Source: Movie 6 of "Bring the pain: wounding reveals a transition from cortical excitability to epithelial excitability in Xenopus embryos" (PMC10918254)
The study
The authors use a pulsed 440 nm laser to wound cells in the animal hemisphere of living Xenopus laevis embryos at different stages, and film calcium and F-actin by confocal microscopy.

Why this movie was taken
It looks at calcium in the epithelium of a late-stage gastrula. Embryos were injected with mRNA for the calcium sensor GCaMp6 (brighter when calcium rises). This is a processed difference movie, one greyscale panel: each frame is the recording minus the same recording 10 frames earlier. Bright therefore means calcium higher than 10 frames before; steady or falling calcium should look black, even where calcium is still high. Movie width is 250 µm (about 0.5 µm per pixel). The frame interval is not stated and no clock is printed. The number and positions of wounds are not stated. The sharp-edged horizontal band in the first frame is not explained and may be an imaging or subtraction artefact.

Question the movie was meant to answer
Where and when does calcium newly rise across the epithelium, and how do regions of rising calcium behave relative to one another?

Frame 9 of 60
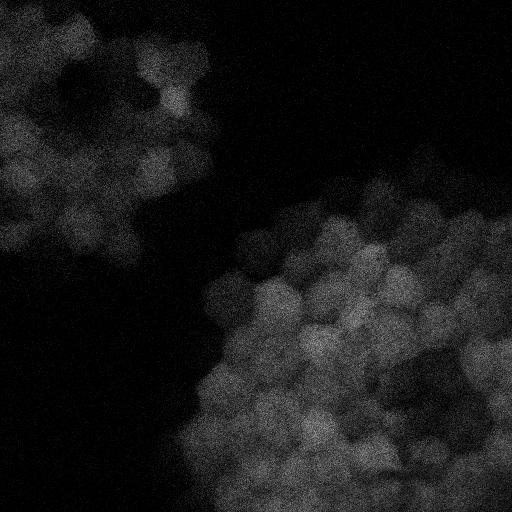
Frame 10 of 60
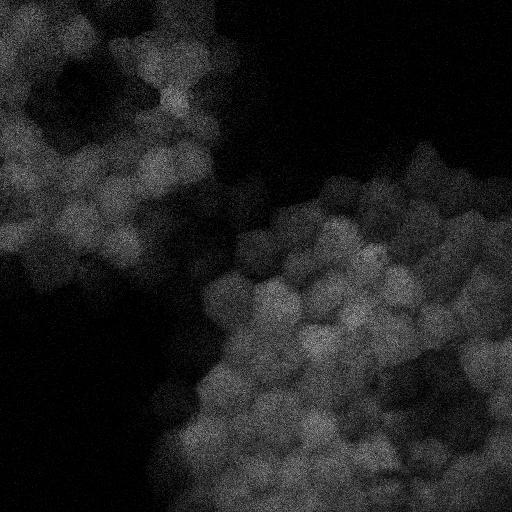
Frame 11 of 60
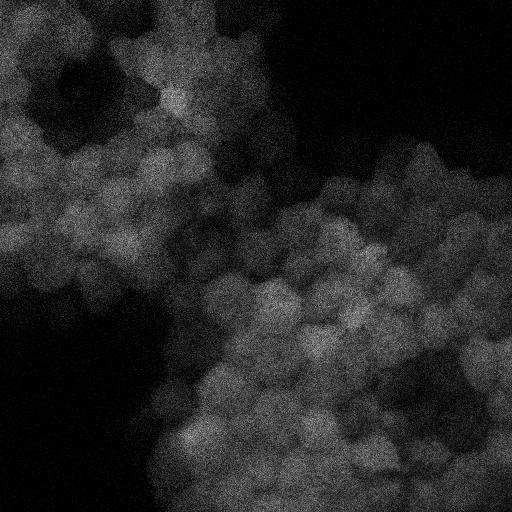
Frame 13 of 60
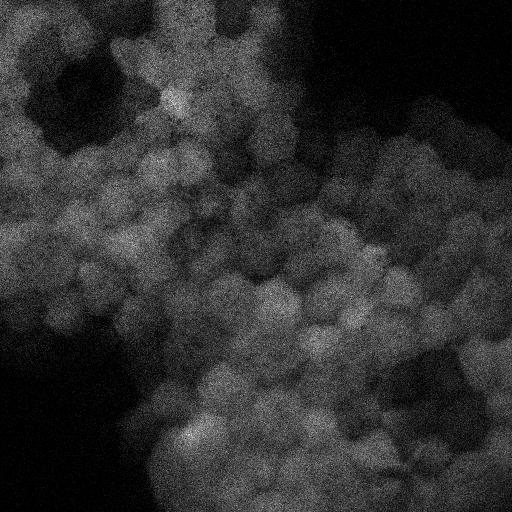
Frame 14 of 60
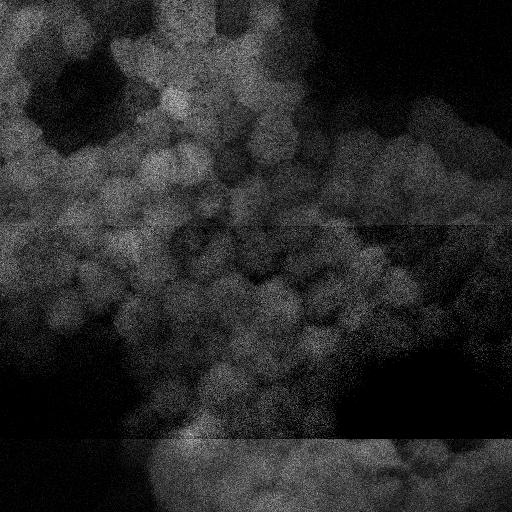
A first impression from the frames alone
Two calcium waves merge without summation and neither visibly re-enters the other's territory. Seen: the fronts converge in frame 9, touch in frame 10 and are continuous by frame 11. Bridging cells never become brighter than their neighbours. Once the comparison frame follows contact (frames 20-29), the merged tissue only plateaus or falls, with no second band of rise. Inference: this resembles mutual arrest, as in excitable media. There is a tension, because a slowing front suggests a diffusing messenger, and linear diffusion should sum where two sources overlap. Saturable release, depleted stores, refractory IP3 receptors or sensor saturation would reconcile the two. Because both waves were already weakening, simple exhaustion is not excluded.

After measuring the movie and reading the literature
Two colliding calcium waves stop without adding up
When calcium waves from two wounds in one frog embryo's skin meet, cells at the meeting line become no brighter than cells reached by one wave, and neither wave shows a full-sized rise just beyond that line, as the source paper itself reports.

What this movie cannot test comes first: it shows one collision in one embryo, and it cannot tell cells that are unable to fire again from cells whose calcium or sensor is already at its ceiling. The two observations hold, and both are in the source paper.

Two laser wounds (flashes in frames 4 and 7) each start a calcium wave in the skin of a late gastrula. The fronts approach in frame 9 and are continuous by frames 11-12. Although this is a difference movie, each cell is compared with its pre-wound state for 10 frames after its own rise, so the claims can be measured.

Meeting cells peak at 55 grey levels. Single waves at the same distances peak at 56 and 52. None of 71 meeting patches comes within 10% of the linear sum. Some groups near the line are brighter than their controls and some dimmer, so the result is 'no addition overall', not 'never brighter'.

Does either wave cross the line? Wave B should have added about 32 levels in A's territory; the excess was 5, and 4 of 62 patches reached half of the expected size. Wave A in B's territory added -1 against 25 expected, with 0 of 23 at half size. A synthetic wave added to the same data was found in 62 of 62 and 21 of 23 patches. A full second wave is excluded there; a small B-into-A residue is not.

The reader left exhaustion open. With no opposing wave, both fronts reached about 300 px, whereas contact was at about 265 px from A and 190 px from B. Exhaustion therefore does not explain the stop near the line, though both waves do weaken and slow here, while the paper calls the calcium wave undamped.

The paper reports no obvious increase in amplitude and names it auto-annihilation. In its rewounding example, a wound two minutes later gives only a modest calcium rise, which supports refractoriness. It suggests depleted stores; this movie cannot test that. I infer mutual arrest of excitable waves, about 70% likely.

A weak second rise in frames 30-43, about 10% of the first, follows the first wave by about 24 frames. It is absent from the one-wound movie. It may be a partial second wave, a rebound or a contraction or focus effect, and remains a lead.

The finding is real, but already published from this same movie.

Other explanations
1. Saturated release or saturated sensor, without true refractoriness (about 0.2 as main cause). For: calcium is still on its plateau when the other wave is due. Against: bridging medians (45-61) are below the near-wound ones (63-81) and still do not add, but sensor amount per cell is unknown; in Fig. 7A'' the weak response comes after calcium had returned to baseline.

2. Simple exhaustion before contact (about 0.05). Against: free sectors carried both waves to about 300 px, so B could have gone about 100 px past the contact line and A about 35-50 px. Not excluded deeper than about 320 px from either wound.

3. Subtraction or display artefact (about 0.05). The bands in frames 4, 6, 7, 14, 16 and 17 are artefacts. Against: the tests use baseline-referenced frames with those bands corrected, tissue does not clip (maximum 242), and raw Fig. 6A agrees.

4. Linear addition of a diffusing messenger with a linear sensor: rejected at full size (0 of 71). A diffusing messenger with threshold or saturable release remains possible and overlaps with the best explanation.

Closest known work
PMC10918254 (source; opened) is the nearest: same movie, same two observations, same interpretation. Left as new: only the measurements, the small B-into-A residual, the weakening with distance, and the late weak rise.
PMC11184134 (opened by keyword): editorial stating that excitable waves mutually annihilate because of refractoriness and summarising the source paper; no collision data.
PMC5317010 (opened by keyword): fly wing discs, refractory period and possible IP3-receptor inhibition; oscillations, not colliding wound waves.
PMC3629559 (opened by keyword): wound calcium wave through gap junctions in fly embryo; no hit for a second wound or annihilation.

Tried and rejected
Chaining differences to rebuild the raw movie: used only as a picture, since falls are clipped to zero. A first bridging comparison gave an 8-19% excess at 220-300 px; with the flash imprint and frame-6 offset corrected and controls clear of contact, no overall excess. A first step test gave +2.7 (60 patches, B into A) and +15.6 (9 patches, A into B) with poorly matched controls; replaced by same-lag, same-radius controls with an added synthetic wave, which gave +5.1 and -0.7. Late-contact patches were brighter than controls in B at 140-190 px (96 v 81, n 15) and A at 240-300 px (59 v 46, n 7); small groups, the B difference partly present before the other wave was due, but they count against a strict 'no addition'. Frame interval about 2 s is inferred from Fig. 6 stamps, so times are in frames. The late rise is not a whole-field change: an unresponsive corner stayed at 3.3-4.6. Literature searches found no closer collision of wound calcium waves.

